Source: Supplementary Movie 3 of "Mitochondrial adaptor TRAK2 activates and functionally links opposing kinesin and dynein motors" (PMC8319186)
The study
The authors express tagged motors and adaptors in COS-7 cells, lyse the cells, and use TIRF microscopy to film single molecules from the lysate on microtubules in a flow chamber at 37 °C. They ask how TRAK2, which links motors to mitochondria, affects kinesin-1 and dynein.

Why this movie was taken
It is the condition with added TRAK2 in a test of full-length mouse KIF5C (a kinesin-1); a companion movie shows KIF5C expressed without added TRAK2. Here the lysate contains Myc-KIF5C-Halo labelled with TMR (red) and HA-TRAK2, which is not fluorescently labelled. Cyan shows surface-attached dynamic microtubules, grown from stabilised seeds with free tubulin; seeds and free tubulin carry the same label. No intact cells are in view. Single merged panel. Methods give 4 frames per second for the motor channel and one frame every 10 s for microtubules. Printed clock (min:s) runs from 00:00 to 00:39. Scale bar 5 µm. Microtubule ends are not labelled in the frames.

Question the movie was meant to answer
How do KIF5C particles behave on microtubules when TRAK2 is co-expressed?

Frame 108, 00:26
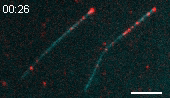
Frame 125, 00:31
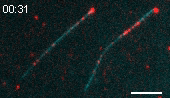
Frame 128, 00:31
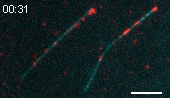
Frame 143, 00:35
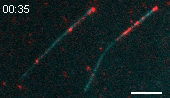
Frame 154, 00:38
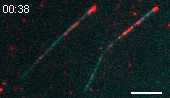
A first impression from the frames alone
One KIF5C particle creeps about 2.3 µm in roughly 12 s on open lattice, near 0.2 µm/s. Seen: a bright particle first appears near the unloaded end by about 00:26 and, sampled across the sheets, keeps shifting the same way until the end of the movie. It pauses often and does not clearly reverse. Its mean is about a quarter of the 0.85 µm/s measured for the long walker farther along the same filament, and there is no visible crowd ahead of it for most of this time. Inference: slow walking here is probably intrinsic to the particle (extra tether, partly inhibited heads, or an opposing dynein brought by TRAK2) and not only a result of traffic. The notes followed it in pieces and the summary gave 0.3 µm/s as its lowest average, so this slow mode was missed. Unlabelled obstacles, or replacement by another motor during a dim phase, remain possible.

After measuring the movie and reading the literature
One kinesin-1 spot creeps along a microtubule
One kinesin-1 spot crept about 2.2 µm toward the growing end of a microtubule in 13 s, at roughly one fifth of the speed of a fast walker on the same filament and with a 3.5 s stop; 6 of 10 hand-picked track segments in this movie were similarly slow, and the cause is untested.

What cannot be settled comes first. TRAK2, dynein and the rigor kinesin holding the filaments are dark, no fast motor crossed the focal stretch, and about ten hand-picked segments cannot test for two speed populations. The cause of the creeping is therefore untested.

The creeping itself is seen. One KIF5C spot appears at frame 107 and is followed in 54 of 54 frames. It advances 2.2 µm in 13.2 s (0.17 µm/s): 0.30 µm/s, a 3.5 s stop, then 0.23 µm/s. Stationary spots and lattice speckles do not move, and the upper filament ends grow, so it is real and plus-end directed. Changing brightness means it need not be one molecule throughout. A dim, equally slow particle lies 0.5-1.4 µm ahead, so the stretch is not quite empty.

It is not alone. Of 10 segments measured on two filaments, 6 were below 0.3 µm/s and 4 ran at 0.46-1.04 µm/s. This is a chosen sample, not a frequency. The paper's pooled histogram (506 events) has one broad main peak near 1.0 µm/s, with about 1% or less in each of the bins at 0.2 and 0.3, which speaks against a large slow class.

Is slowness in the particle or the track? The evidence is mixed. Slow and fast particles used the same stretch in 2 of 2 places compared: 0.20 versus 1.04 µm/s on open lattice, and 0.27 versus 0.71 µm/s where crowding could explain it. Only the first is clean. Against this, two particles slowed near the same position (about 34 px) on the curved filament, as a local obstacle would cause. I put particle-bound slowness at 42% and obstacles at 33%.

Dynein drag is less favoured but open: purified TRAK complexes with both motors keep kinesin-like speed, yet the one labelled ternary complex moves at only about 0.35-0.5 µm/s. A weak creeper in Movie 2, without added TRAK2, suggests that added TRAK2 may not be needed.

The nearest paper opened is PMC7305210: TRAK1 tethers KIF5B, slows it and adds pauses. Slow KIF5C tracks are also plotted, without comment, in the source's Supplementary Fig. 10. What remains new is small: individual tracks at 0.15-0.28 µm/s in this condition. Supplementary Fig. 1, with the tailless KIF5C control, was read only as a caption. The next tests are that control, filaments held without rigor kinesin, and labelled TRAK2.

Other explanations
1. Obstacles (rigor kinesin E236A coated on the glass; lysate MAPs; unlabelled KIF5C): about 33%. For: focal stop at one place; two particles slow at about 34 px on the curved filament. Against: moving phases are still only 0.23-0.30 µm/s; one clean same-stretch contrast. Protofilament-specific blocks are not excluded.
2. Opposing dynein brought by TRAK2: about 15%. For: kinesin-1/DDB pairs include slow traces (PMC9545524, median 290 nm/s); the paper's one three-part complex moves at about 0.5 µm/s after its pause and about 0.35-0.4 µm/s by eye in Fig. 5g, below the KIF5C mean of 1.0. Against: no LIS1 was added here; purified TRAK complexes with both motors keep kinesin-like speed (PMC10011603); one slow KIF5C-TRAK2 track in Supp. Fig. 10 shows no clear dynein.
3. Relay of particles or a multi-motor aggregate: about 8%. For: brightness changes. Against: 54 of 54 frames without a gap; slow spots are not consistently brighter (median amplitudes 81 and 51 for slow, 63 and 46 for fast).
4. Drift, sliding filament or noise: about 2%; lattice and stationary spots do not move.

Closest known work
Nearest: PMC7305210 (opened at passages). TRAK1 tethers KIF5B, lowers speed (918 ± 171 to 599 ± 262 nm/s), adds pauses and lengthens dwell. Same: mitochondrial adaptor with kinesin-1, slowing with long dwell. Differs: TRAK1/KIF5B and a much higher mean speed. Left as new: only individual KIF5C tracks at 0.15-0.28 µm/s lasting 4-32 s in the +TRAK2 condition, not described in the passages I read; TRAK2 presence on them is untested.
PMC6139881 (opened at passages): kinesin-1 no-or-slow periods even at low density, modelled as transient inactivity; they last tenths of a second.
PMC9545524 (opened at passages): slow traces of kinesin-1 joined to dynein-dynactin-BicD2 by DNA.
PMC10011603 (opened at passages): TRAK complexes with both motors move at kinesin-like speed.
PMC8319186 (source): rare slow bins and slow kymograph tracks plotted, not discussed in passages read.

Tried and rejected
Drift or sliding filament: rejected (0 px lattice shift on 2 of 2 filaments; stationary spots still). Pure diffusion: rejected for the focal track (2% backward 1 s steps, rising MSD). Relay: unlikely, not excluded. Visible traffic as sole cause of the focal slowness: unlikely but not excluded, since the dim particle ahead is slow too. Dynein drag: less favoured, not rejected; the ternary complex in Movie 6 and Fig. 5g is slower than the KIF5C mean. Not run: two-population speed test, track-position stall map, photobleaching count, KIF5C(1-560) comparison; no tool calls remain.

